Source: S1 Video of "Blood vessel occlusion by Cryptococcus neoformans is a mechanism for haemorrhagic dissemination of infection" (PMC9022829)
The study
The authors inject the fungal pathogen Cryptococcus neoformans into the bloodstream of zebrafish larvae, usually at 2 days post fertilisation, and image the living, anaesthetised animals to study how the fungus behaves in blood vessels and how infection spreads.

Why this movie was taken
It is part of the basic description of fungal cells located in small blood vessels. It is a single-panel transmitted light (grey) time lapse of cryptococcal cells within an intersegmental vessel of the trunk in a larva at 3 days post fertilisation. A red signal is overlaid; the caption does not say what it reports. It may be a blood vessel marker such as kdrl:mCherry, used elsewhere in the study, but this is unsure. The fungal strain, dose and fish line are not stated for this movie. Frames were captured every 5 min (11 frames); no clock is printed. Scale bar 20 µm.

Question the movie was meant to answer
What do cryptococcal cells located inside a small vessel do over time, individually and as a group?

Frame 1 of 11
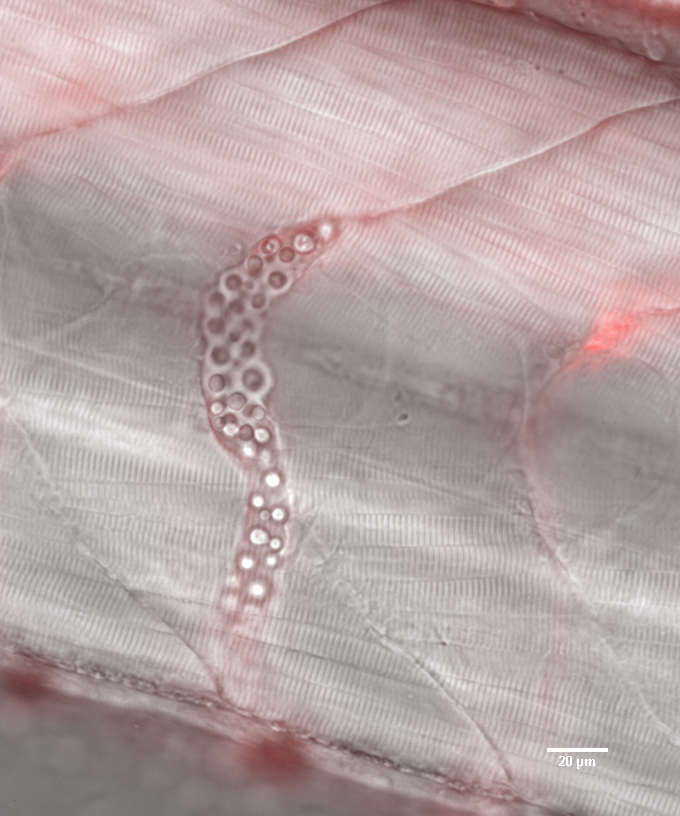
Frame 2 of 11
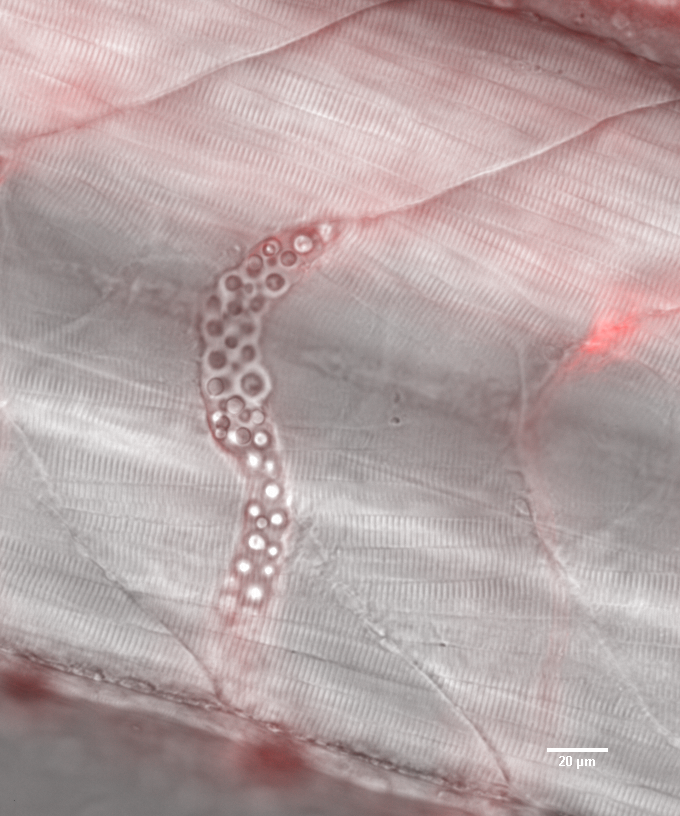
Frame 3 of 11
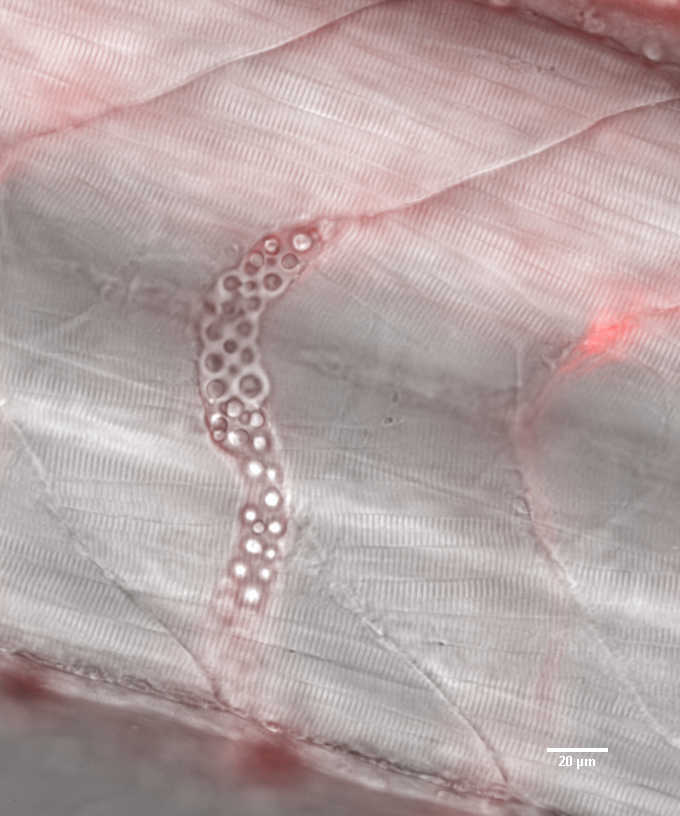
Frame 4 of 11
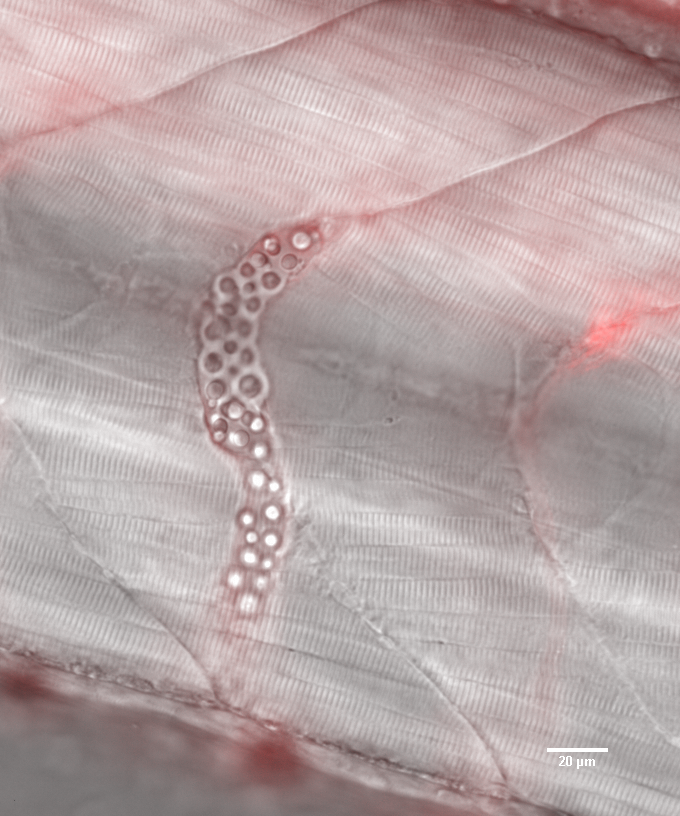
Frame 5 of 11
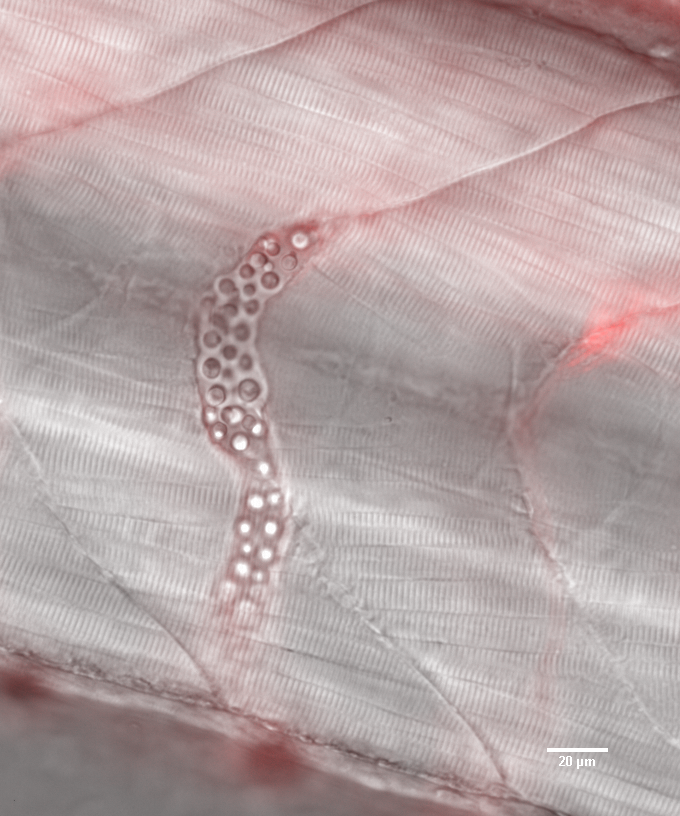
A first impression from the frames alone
The lower column compacts by about a third before it arrests. Seen: the large yeast below the neck travels roughly 23 µm, yeasts midway down roughly 13-15 µm, and the leading focused yeast only about 9 µm while it can be followed (to about frame 7). The distance between the first and last therefore falls from roughly 36 µm to roughly 23 µm, with most movement over by frame 8. Estimates come from the contact sheet and allow for only small tissue drift. Inference: the yeasts pile up against slower cells ahead and the stall follows this packing. That favours a downstream jam over simple loss of pressure, which the notes left open. The vessel dives here, so part of the shortening could be foreshortening.

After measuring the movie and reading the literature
Sliding yeast column shortens without clear packing
In one small fish vessel, the lower part of a sliding column of fungal cells becomes 30-40% shorter along the vessel before it stops, but the cells are not clearly packed tighter at that moment, so this flat movie cannot show that a jam stopped them.

The shortening is real; that packing caused the stop is not shown. The tests that would settle it, depth, blood flow and other vessels, cannot be run on one flat movie.

After removing stage drift, I tracked eleven yeasts in and below the neck. The large yeast below the neck travels 23.6 µm and the leading yeast 6.9 µm, so their distance falls from 36.1 to 21.1 µm by frame 8. Six yeasts followed throughout shorten to 0.69 of their length by frame 7. Static tissue moves at most about 1.2 µm.

Do the cells pack more tightly? The measures disagree. By frame 7 the mean nearest-neighbour distance of eight yeasts is unchanged (6.04 to 6.16 µm) and the area of six is unchanged (0.98, range 0.80-1.22). Yet 6 of 10 lengthwise pairs are closer by over 1 µm, second-neighbour distance falls from 8.36 to 7.61 µm and then 7.07, and my hand count in a fixed window rises from 8 to 9 and then 10. An automatic count stays at 8-9 at those frames but is noisy. The area of eight yeasts is clearly smaller only in frame 11 (0.81), after the stop. Some packing, up to about a quarter in area, is therefore possible; packing by a third is not shown. I had read the shortening as sideways spreading, but that holds for six yeasts and fails for eight.

Where does the length go? Cells just above and below the neck separate from 23.4 to 40.3 µm, and the column from its near-still top to its leading yeast lengthens by 7%. Slowness belongs to the lowest part of the vessel and does not grow with time at fixed depth. The two lowest yeasts fade while muscle stays sharp. I infer that fixed vessel shape, a narrow neck and then a dive, explains most of the shortening, at about 55%.

A jam stays possible at about 25%. The lowest cells slow first and upper cells creep on after the lower column stops, though a static slow zone would also slow the lowest cells first. Lost pressure or a growth push from above are untested.

The source paper uses the video to show budding, and no figure opened plots spacing or speed. It reports no evidence that masses move along vessels; this one mass did, by about 23 µm in 30 min. The nearest other work opened concerns clogs in tapered channels. One animal, one vessel.

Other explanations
1. Downstream pile-up and jam (first reader), about 25%. For: the lowest cells slow first (speed frames 5-7 over frames 3-5: I 0.25, E 0.30, H 0.35, F 0.48; A 0.69, K 0.88, B 1.15, P 1.4); upper yeasts Q and R1 creep on after frame 7; the packing measures 'for a rise' listed above. Against: nearest-neighbour distance is flat, the clearest area loss comes after the stop, and relative speed at fixed depth does not decline. Cells entering a static slow zone would also slow lowest first.
2. Pure foreshortening with constant true spacing, about 10% as the whole cause, likely a contributor. For: fading of the lowest cells. Against: A-F are mostly in bright focus and still shorten to 0.69. Not testable without depth.
3. Rearrangement from staggered to side-by-side order, a likely contributor: seen by eye, but the sideways-spread test is mixed.
4. Pressure loss as the cause of the stop: compatible with all of these. The lower column stops together between frames 7 and 8. Untested.
5. Growth push from above: travel rises from the top (0.7, 1.4, 5.8, 7.9-8.6 µm) and small cells appear above the neck (by eye). Against: uneven motion and a stop within 5-10 min. Untested.
6. Drift, focus or tracking error, under 5%.

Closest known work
Nearest opened: PMC9022829 (passages and most figures): the same movie, trapping, proliferation and blocked flow; no spacing or speed measured, and no mass movement reported. PMC9803713 (opened, passages): rigid particles clog tapered microchannels, clogs grow upstream, packing varies with pressure; non-living, no vessel, no shortening of a moving column. PMC11809470 (opened, passages): budding yeast growing in confinement build pressure; relevant to the growth push only. It cites Delarue 2016 (self-driven jamming in growing microbial populations), which my search did not return and I did not open. PMC10100726 (opened, passages): Cryptococcus lodged in zebrafish brain vessels; no column motion in what I read. PMC6035199 (abstract only): jamming versus clogging in disks. Left as new: only the measured shortening and stop of one yeast column in one vessel. Eight searches returned nothing closer; seven calls are listed because one search per call, and none was a full survey.

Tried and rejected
Stage drift, focus drift and spliced frames as the cause: rejected. Sideways spreading as the main account: my earlier claim, withdrawn because it holds for A-F but not for the eight-yeast set. A flat cell count as proof of no packing: withdrawn, since the hand count rises 8 to 10 while the automatic count is flat but noisy. Vessel width from edge profiles: not conclusive. Static speed field versus per-cell speed: not decisive. Repeat in other movies: none exist.

